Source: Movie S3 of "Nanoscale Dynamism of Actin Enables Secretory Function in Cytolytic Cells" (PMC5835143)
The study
The authors use live super-resolution microscopy to follow filamentous actin at the immune synapse, the contact a natural killer (NK) cell makes with its target. Here the target is replaced by glass coated with antibodies to the integrin subunit CD18 and the activating receptor NKp30. The cells are NK92, a human NK cell line.

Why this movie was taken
It is part of the description of actin movement at the synapse of untreated cells that have already spread, about 30 min on the coated glass. The grey signal is LifeAct-mEmerald, a reporter of filamentous actin, imaged by TIRF-SIM, which shows only the part of the cell close to the glass. Orange arrows are computed by optical flow (Farneback algorithm) and give the direction and amplitude of actin signal movement between frames; they are drawn on a regular grid and are not a stain. Single panel showing part of a cell and its edge; black on the right is outside the cell. One frame every 5 s, printed clock 0 to 95 s. No scale bar is visible in the frames provided.

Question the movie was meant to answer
Does actin at the edge and in the interior of the synapse move, in which directions, and is any direction of movement sustained over time?

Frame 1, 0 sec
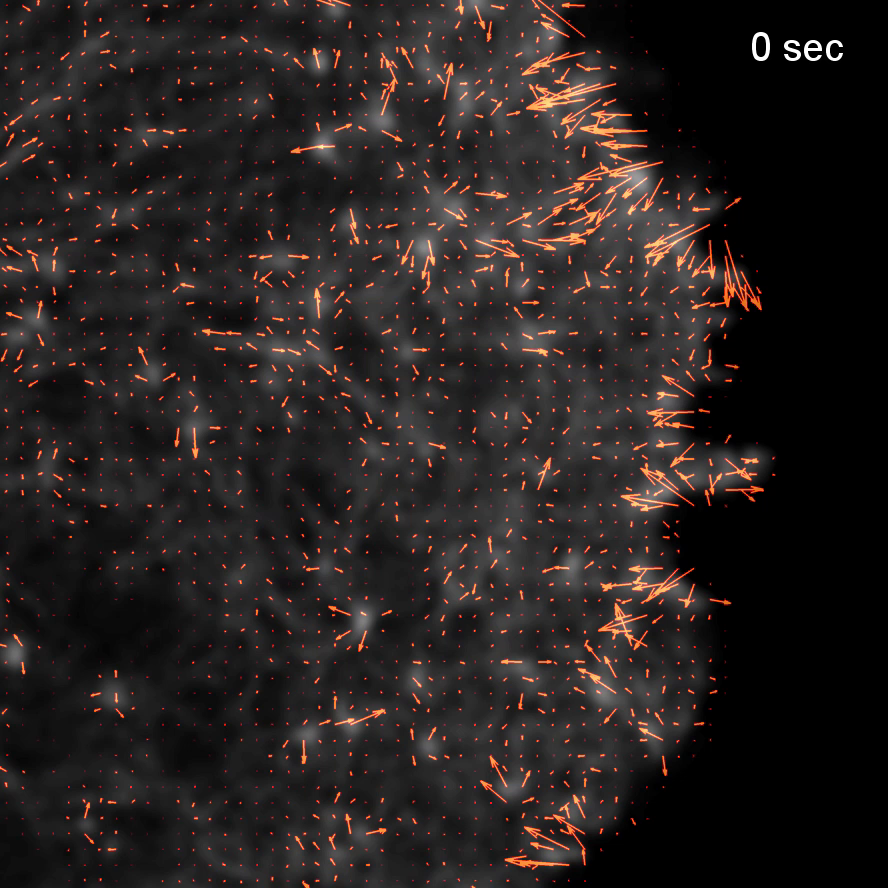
The NK92 cell has already flattened onto antibodies that engage CD18, the β2 subunit of integrins such as LFA-1, and the activating receptor NKp30, so this glass contact stands in for the synapse with a target. In lymphocyte synapses generally, actin polymerises against the membrane at the rim and the network is pushed and pulled inward by assembly and myosin II; in another NK line, spreading on anti-CD28, this flow runs at about 0.15 µm/s and stops when myosin contractility is blocked [PMC9367451]. Integrins can couple such flow to the surface. Inside lies a finer cortical mesh, whose gaps must admit lytic granules in NK cells. The experiment asks whether rim and interior actin move, which way, and whether any direction persists.

The longest vectors lie along the rim and mostly point into the cell, as retrograde flow would give. No earlier frame is shown, so this opening movement cannot be checked against the position of the edge. The direction is not uniform: a finger-like, probably filopodial protrusion has outward vectors near its tip, and one stretch of edge above it has vectors partly along the margin. The interior holds a fine mesh with scattered actin-rich foci and short vectors in mixed directions. Vectors diverging from single foci may reflect brightening or fading actin, rather than transport. One interval cannot show persistence.

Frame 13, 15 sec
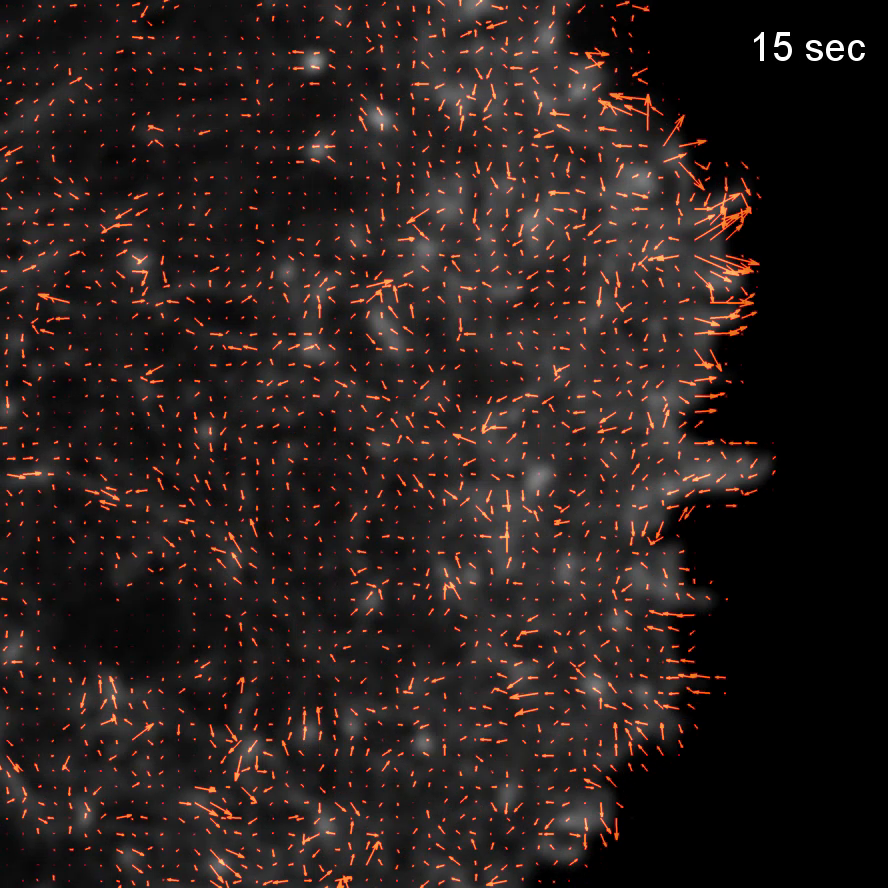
The NK cell is reworking its rim in separate sectors that advance or withdraw, rather than drawing the whole edge steadily inward. Above the finger-like protrusion the margin stood almost still from 0 to 5 s, when its vectors were mixed, and then moved outward, with outward vectors appearing by 10 to 15 s. An actin focus that began at the rim stayed nearly in place and now sits just inside it. Local polymerisation has probably outpaced retrograde flow, perhaps with integrin-linked adhesion holding older actin in place. The lobe below the protrusion has meanwhile drawn back under inward vectors in each interval. The protrusion itself keeps nearly the same length.

The inward vectors of the opening frame were therefore not followed by withdrawal of the upper rim, so they are weak evidence for sustained retrograde flow there. Inside, vectors remain short and change direction between intervals, while several foci persist almost in place, suggesting local mesh turnover or jostling rather than directed transport. LifeAct signal in the mesh far from the edge has fallen by roughly a quarter, while some foci stay bright; the mesh may be losing filaments or lifting from the glass, though an illumination or display change is not excluded.

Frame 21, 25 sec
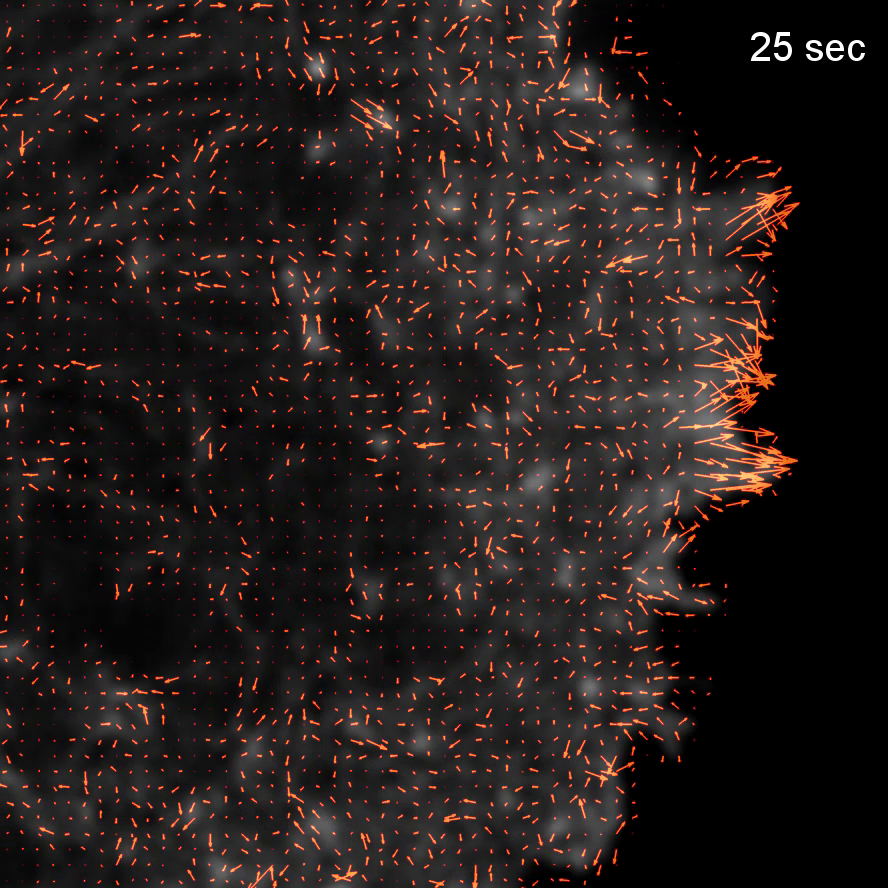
The NK cell is now extending a broad, lamellipodium-like sheet along the upper rim, and the advance spreads sideways. At 15 s outward vectors were longest well above the finger-like protrusion. By 20 s they reached its base, and by 25 s actin had filled the notch and absorbed most of the finger into the sheet. The sector that advanced first now carries shorter vectors, except at a new pointed projection at its upper end. Branched assembly, probably by Arp2/3, would explain a sheet growing between existing protrusions. Older foci just behind the rim stay nearly in place, so the outward vectors likely report new actin at the edge rather than outward transport of the network. Alternatively, some overlying edge may have settled onto the glass.

Below the finger, withdrawal continues just under the protrusion but has nearly stopped on the face of the lobe, leaving short spikes, and the lobe's lowest stretch has edged slightly outward. The upper sheet has advanced for about 15 to 20 s and the lobe withdrew for about as long. Interior vectors stay short and mixed around persistent foci.

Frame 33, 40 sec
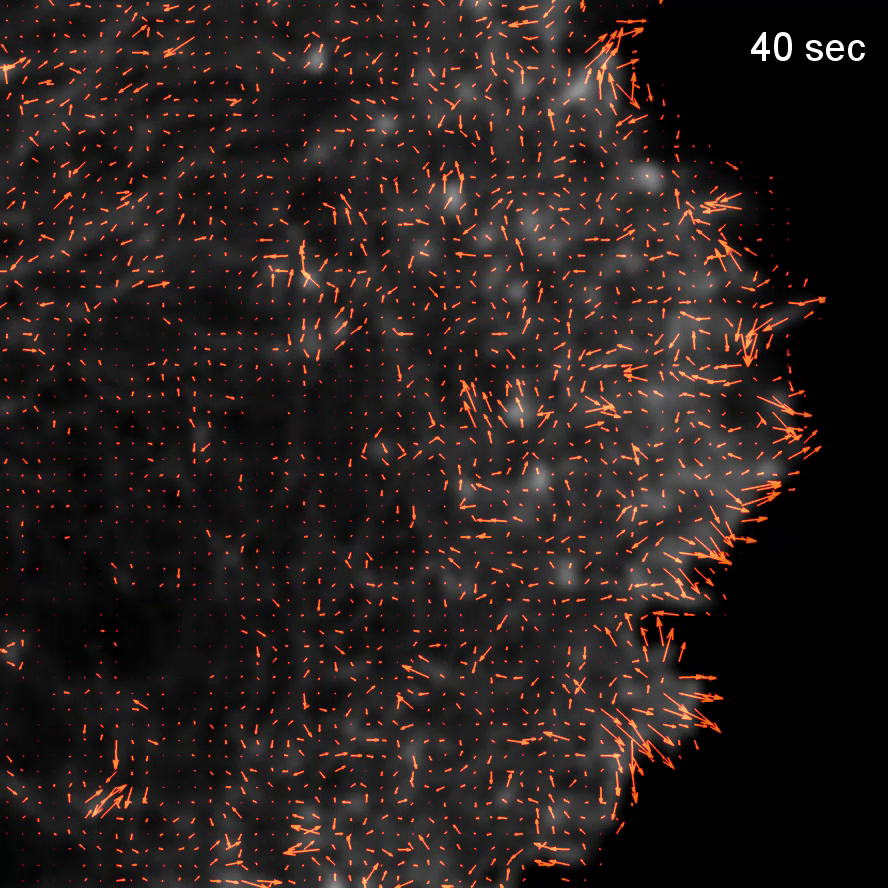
The NK cell has passed its advance along the margin from the upper sheet to its lower flank, and has started a second advance on the lobe below. The upper sheet slows and partly withdraws. The longest outward vectors shifted from the former finger at 25 s to the flank beneath it at 30 to 35 s, which resembles the laterally travelling protrusion waves of other spreading cells. The lobe reversed to outward by 35 s, while the notch between it and the flank was still or receding, so it probably restarted on its own rather than being reached by the flank's wave. By 40 s actin fills between the lobe's spikes, and its upper side also pushes into the notch.

The upper pointed projection has faded and drawn back, and a thin, probably filopodial spike now extends below it. Behind this edge, inward vectors at 35 and 40 s fit brief retrograde flow, but fading actin could also produce them. A dim gap behind the sheet's front may mark actin loss or membrane lifting off the glass.

Several older foci remain in place while another brightens nearby, and interior vectors stay mixed, supporting local turnover over sustained transport.

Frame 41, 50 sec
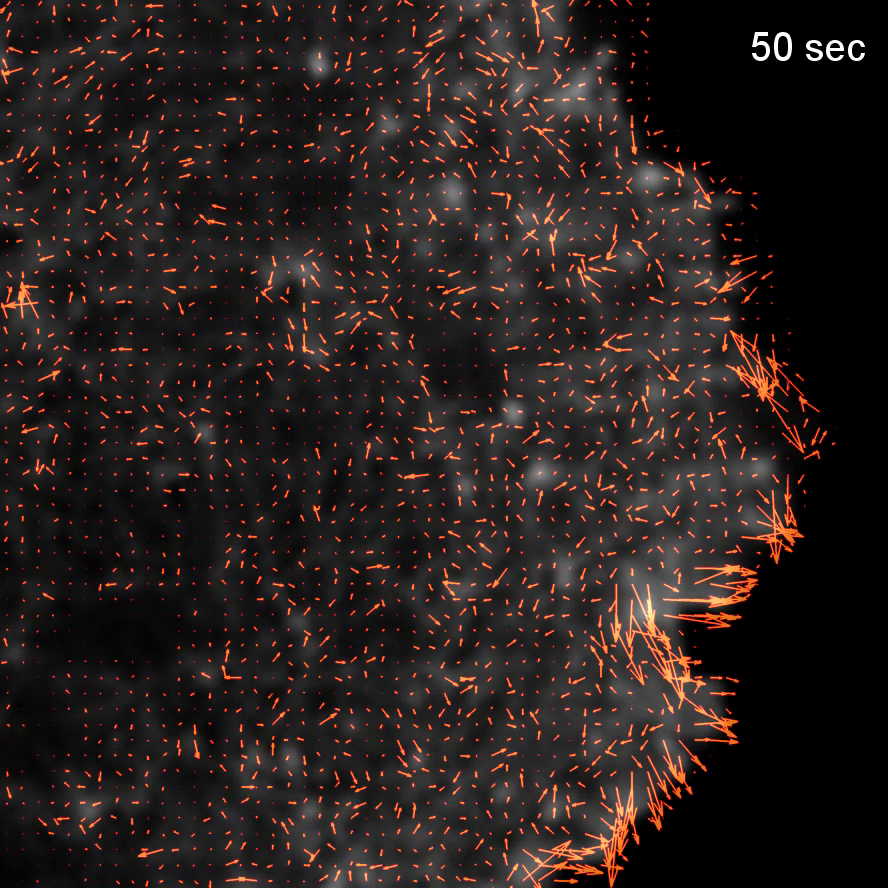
The NK cell continues to hand protrusion down its margin, abandoning the upper front while the flank and lobe below advance together. The dim gap behind the upper front widened until only a thin actin band remained at 45 s, and by 50 s that band and the nearby spike had gone. Actin there was probably disassembled or the membrane lifted off the glass, so the earlier inward vectors may reflect fading rather than retrograde flow. The long, conflicting vectors left along this margin are poor evidence of transport.

Below, flank and lobe have closed much of the notch between them, probably by branched assembly. Lobe-edge actin pointed into the notch at 45 s, and by 50 s brighter actin fills its base. Outward motion has lasted about 20 s on the flank and 15 s on the lobe, and now extends along the lobe's lower edge. Interior vectors stay mixed, with several foci still in place.

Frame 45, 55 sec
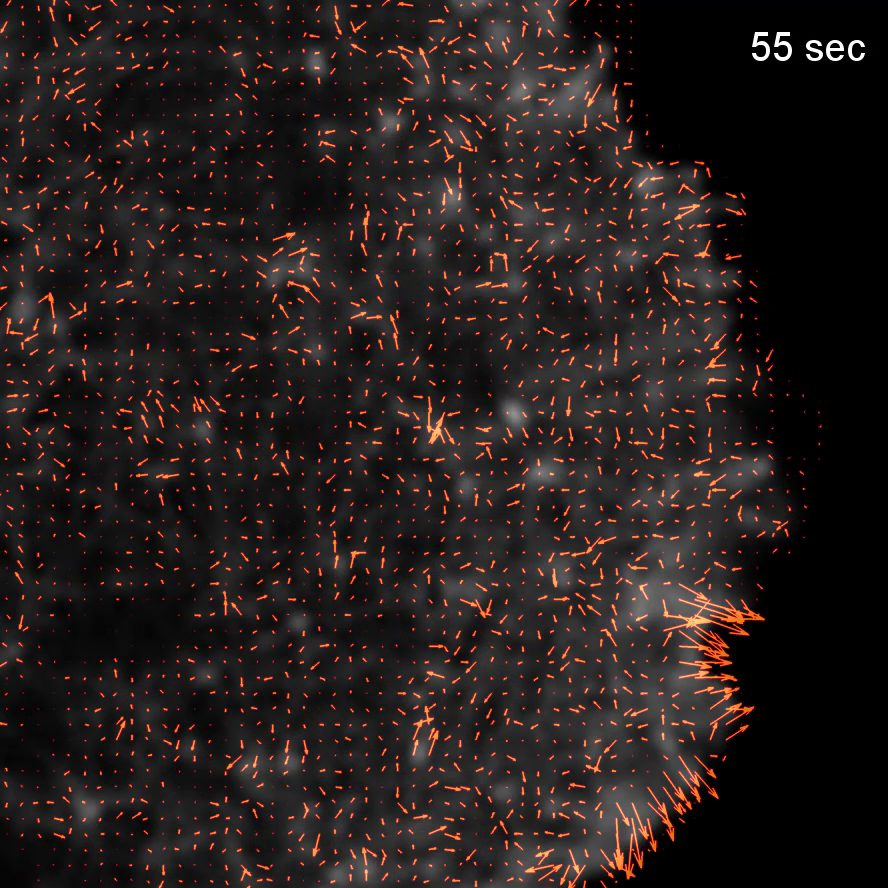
The NK cell now confines protrusion to the notch and the lobe, where the margin pushes outward as one continuous front. At 50 s, actin vectors at the base of the notch ran partly along the margin. Now they point out of the cell, and LifeAct-labelled actin has filled more of the recess, making the edge smoother. New branched assembly along the membrane probably explains this better than actin sliding in from the flank, although the two could combine. The vectors fan out roughly perpendicular to the curved lobe edge, as expected if each stretch of membrane is pushed locally.

The flank has stopped after about 20 s of advance. Its outer tip and the abandoned upper front now carry only short vectors, some pointing inward, so neither shows strong retrograde flow. Outward movement has lasted 20 to 25 s on the lobe. Inside, directions remain mixed around foci that stay in place, so sustained direction is still a property of the edge, sector by sector.

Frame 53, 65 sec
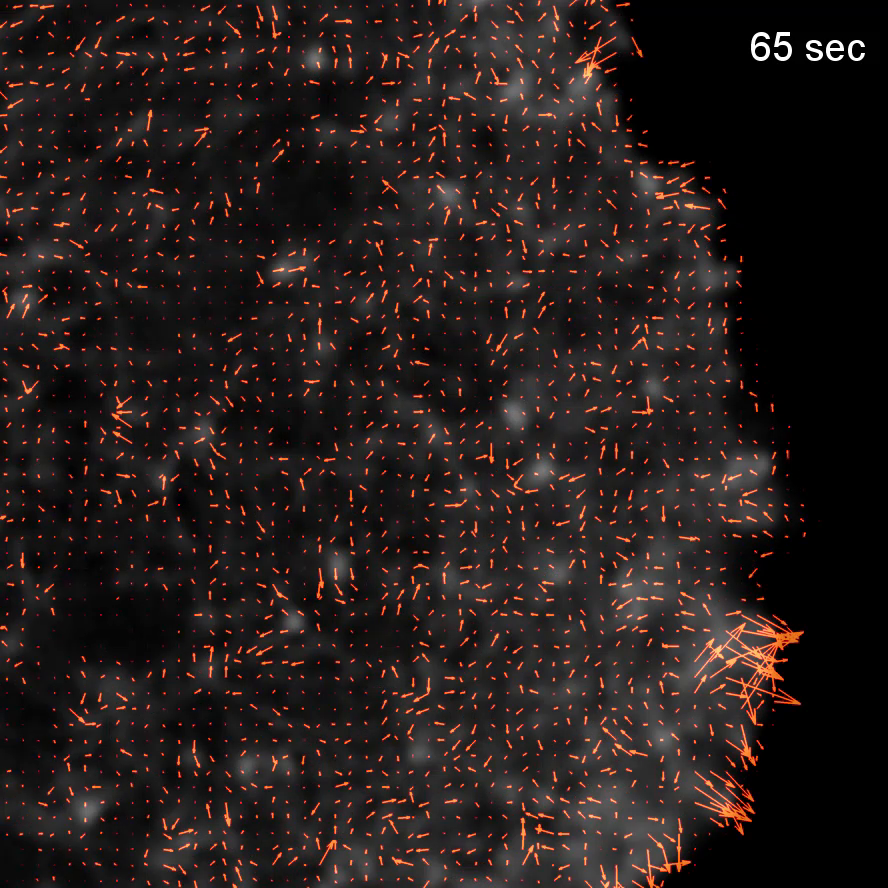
The NK cell has turned the notch into its leading front: the recess seen at 55 s was filled by 60 s, and by 65 s the same stretch bulges outward as a blunt corner. Because the front is now convex, assembly did more than fill the gap; new branched actin is probably still pushing the membrane. Vectors that cross and converge at the corner's tip fit rapid actin gain poorly tracked by optical flow better than streams of filaments meeting there.

The lobe also keeps advancing, but its even fan of vectors has broken into stronger and weaker stretches, suggesting locally varying assembly. Outward motion has now lasted about 25 to 30 s at the former notch and 30 to 35 s on the lobe, while the flank above, which stopped about 10 to 15 s ago, recedes slightly. Just behind the front, short vectors partly point inward and the bright patch at the old notch base has dimmed, consistent with weak retrograde flow or disassembly.

The upper edge shows small, mostly inward vectors. Interior foci largely stay put amid mixed directions.

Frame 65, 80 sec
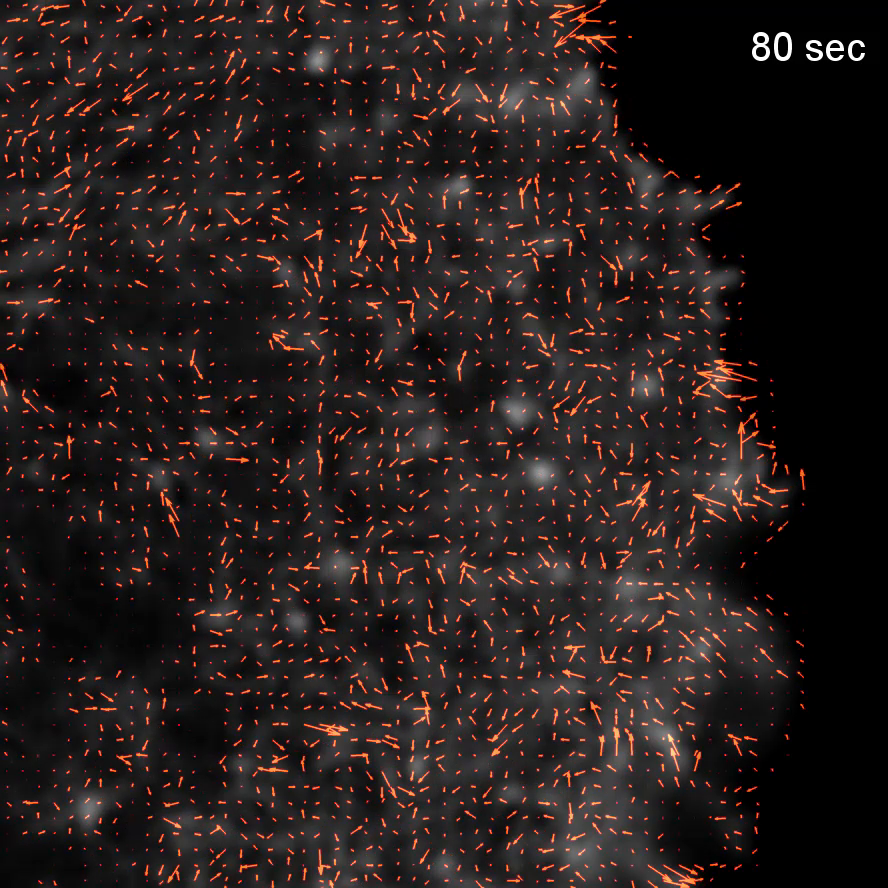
The NK cell ends its long protrusive phase at the former notch and lobe, and this front stalls in sequence. Vectors at the blunt corner still point outward at 70 s but are short by 75 s and mostly inward by 80 s, while part of the lobe edge pushes on until 75 s. Outward motion lasted about 30 to 35 s at the former notch and about 40 s on the lobe, the longest advance so far.

The corner hardly recedes, leaving a broad, dim, rounded sheet, so assembly has probably slowed to match weak retrograde flow or disassembly. A dark gap opens behind the lobe's faint front, as happened before the upper front was lost; actin may be thinning there, or the membrane lifting.

Just above the flank, a dim bulge of actin appears at 70 s and is largely gone by 75 s, when a burst of inward vectors marks its loss. So brief a protrusion probably failed to hold the glass, or only touched it. Inside, two neighbouring foci brighten in place. The surrounding mesh signal rises by about a quarter and interior vectors lengthen, yet most remain mixed, though some align locally with streaky actin far from the edge. Brightening mesh, rather than faster transport, could lengthen them.

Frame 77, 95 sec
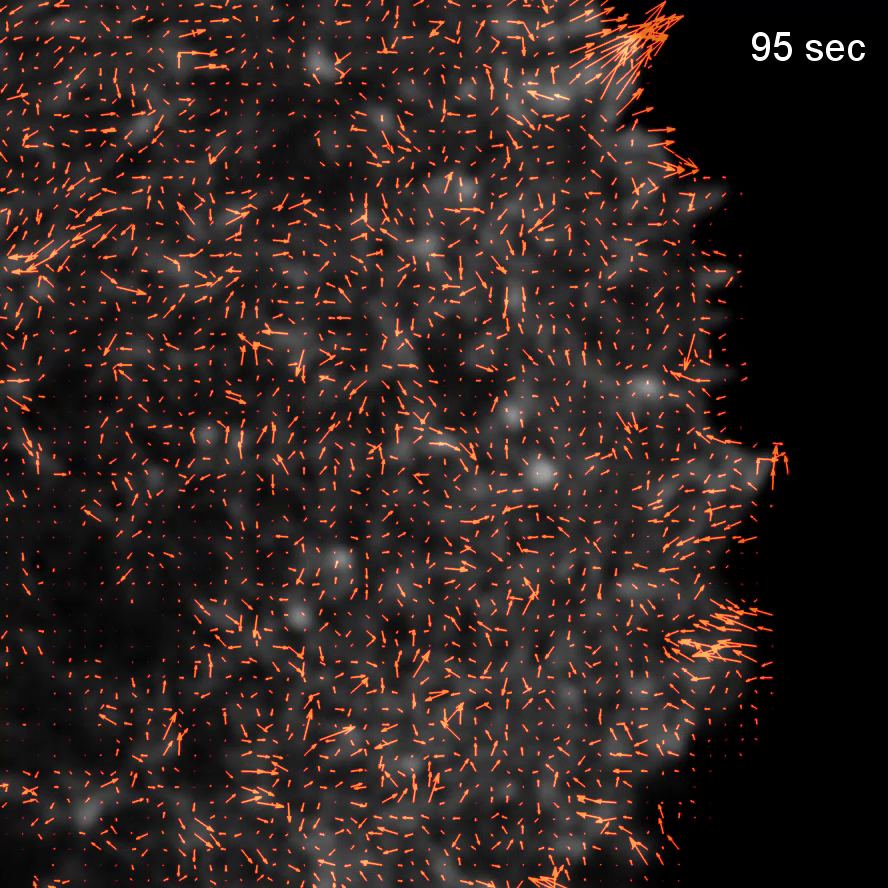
The NK cell now retracts the front that had stalled and restarts protrusion at the upper rim. Inward vectors on the former notch's rounded sheet strengthen from 85 to 95 s as its edge recedes, which fits assembly falling below retrograde flow. Fading actin probably contributes too, because the lobe's faint outer front disappears beyond its dark gap with few strong vectors, repeating the earlier loss of the upper front. Disassembly and membrane lifting remain indistinguishable there.

At the far upper rim, vectors turn from inward at 80 s to mixed, then outward by 95 s as actin fills the margin, probably a fresh burst of branched assembly. The flank narrows to a pointed tip without a consistent direction.

Inside, the mesh keeps brightening, to near its level at the start, and interior vectors reach about twice their length at 65 s, approaching those of the rim. They still show no common direction and hardly keep one from one interval to the next, while several foci hold their places. This fits mesh refilling or settling back toward the glass better than organised flow. Across the movie, edge sectors sustain a direction for roughly 10 to 45 s before reversing or stopping, while interior actin moves and turns over without a sustained common direction.

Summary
An NK cell builds its synapse by polymerising actin against the membrane at the rim and keeping a finer cortical mesh inside, with integrin and NKp30 contacts probably anchoring parts of it. This spread NK92 cell remodelled both. The upper rim barely moved from 0 to 5 s, then advanced, and by 25 s a lamellipodium-like sheet had absorbed most of a finger-like protrusion. Protrusion passed to the flank at 30 to 35 s, when the lobe below began its own advance. Both pushed into the notch between them, which filled by 60 s and bulged outward by 65 s. The upper front lost its actin by 50 s. The notch and lobe stalled between 70 and 80 s, then withdrew by 95 s while the upper rim advanced again. The visible contact area grew from 10 to 70 s and then gave back about half of that gain. Inside, the mesh dimmed and rebrightened around foci, several of which stayed in place. Local imbalance between assembly and retrograde flow or disassembly probably drove the edge changes.

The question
Both regions move. Edge actin moves outward and inward, sector by sector, for roughly 10 to 45 s before reversing or stopping: outward on the sheet at 25 s, outward on the lobe at 50 s and the notch at 65 s, and inward at the former notch at 95 s. The inward vectors at 0 s cannot be checked, because no earlier frame is shown and the upper edge did not follow them. Interior vectors are mixed throughout and barely keep a direction from one 5 s interval to the next. They are much shorter than rim vectors in most frames but double in length between 65 and 95 s as the mesh brightens, still with no common direction. The movie answers clearly for apparent direction in this region, but only partly for filament motion, because optical flow can read brightening, fading or vertical movement as transport. Flow at the 0.15 µm/s reported for another NK line on anti-CD28 [PMC9367451] would shift the mesh about 0.75 µm between frames, perhaps too far for a fine mesh to be followed. It shows part of one cell for 95 s, so slower flow could also be missed.

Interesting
1. Protrusion travels along the margin from upper sheet to flank (10 to 50 s), but the lobe starts separately at 30 to 35 s, while the notch between is still or receding, and the two advances meet in the notch at 45 to 50 s. This could be excitable Arp2/3 activity with more than one starting site. I am fairly confident in the sequence and the separate start, less in excitability. Kymographs along the edge, a WAVE-complex reporter and Arp2/3 inhibition with CK-666 would test it.

2. Two fronts, the upper one (40 to 50 s) and the lobe (75 to 95 s), fade after a dark gap opens behind them, and a dim bulge above the flank appears at 70 s and is largely gone by 75 s. This could mean actin disassembly or membrane that fails to hold the glass. I am confident in the pattern but not the cause. A membrane dye with LifeAct in TIRF, plus lattice light-sheet imaging, would separate them.

3. Some interior foci hold position for tens of seconds, one near the upper interior from 0 to 95 s, while the mesh around them dims by about a quarter by 15 s, partly recovers by 40 s, dims again by 65 s and regains its brightness by 95 s. The foci could be fibre crossings, as the study describes for similar foci, or WASP-dependent sites like those in T cells, where actin enriched at receptor contacts is lost within 5 s of Arp2/3 inhibition [PMC4355629]. I am fairly sure of their persistence and unsure of their identity. The mesh changes could be turnover, vertical movement of the cortex or an imaging change, since recovery rules out simple bleaching as the only cause. Labelling talin and WASP, photobleaching recovery of actin, omitting anti-CD18 and a membrane marker as intensity reference would test this.

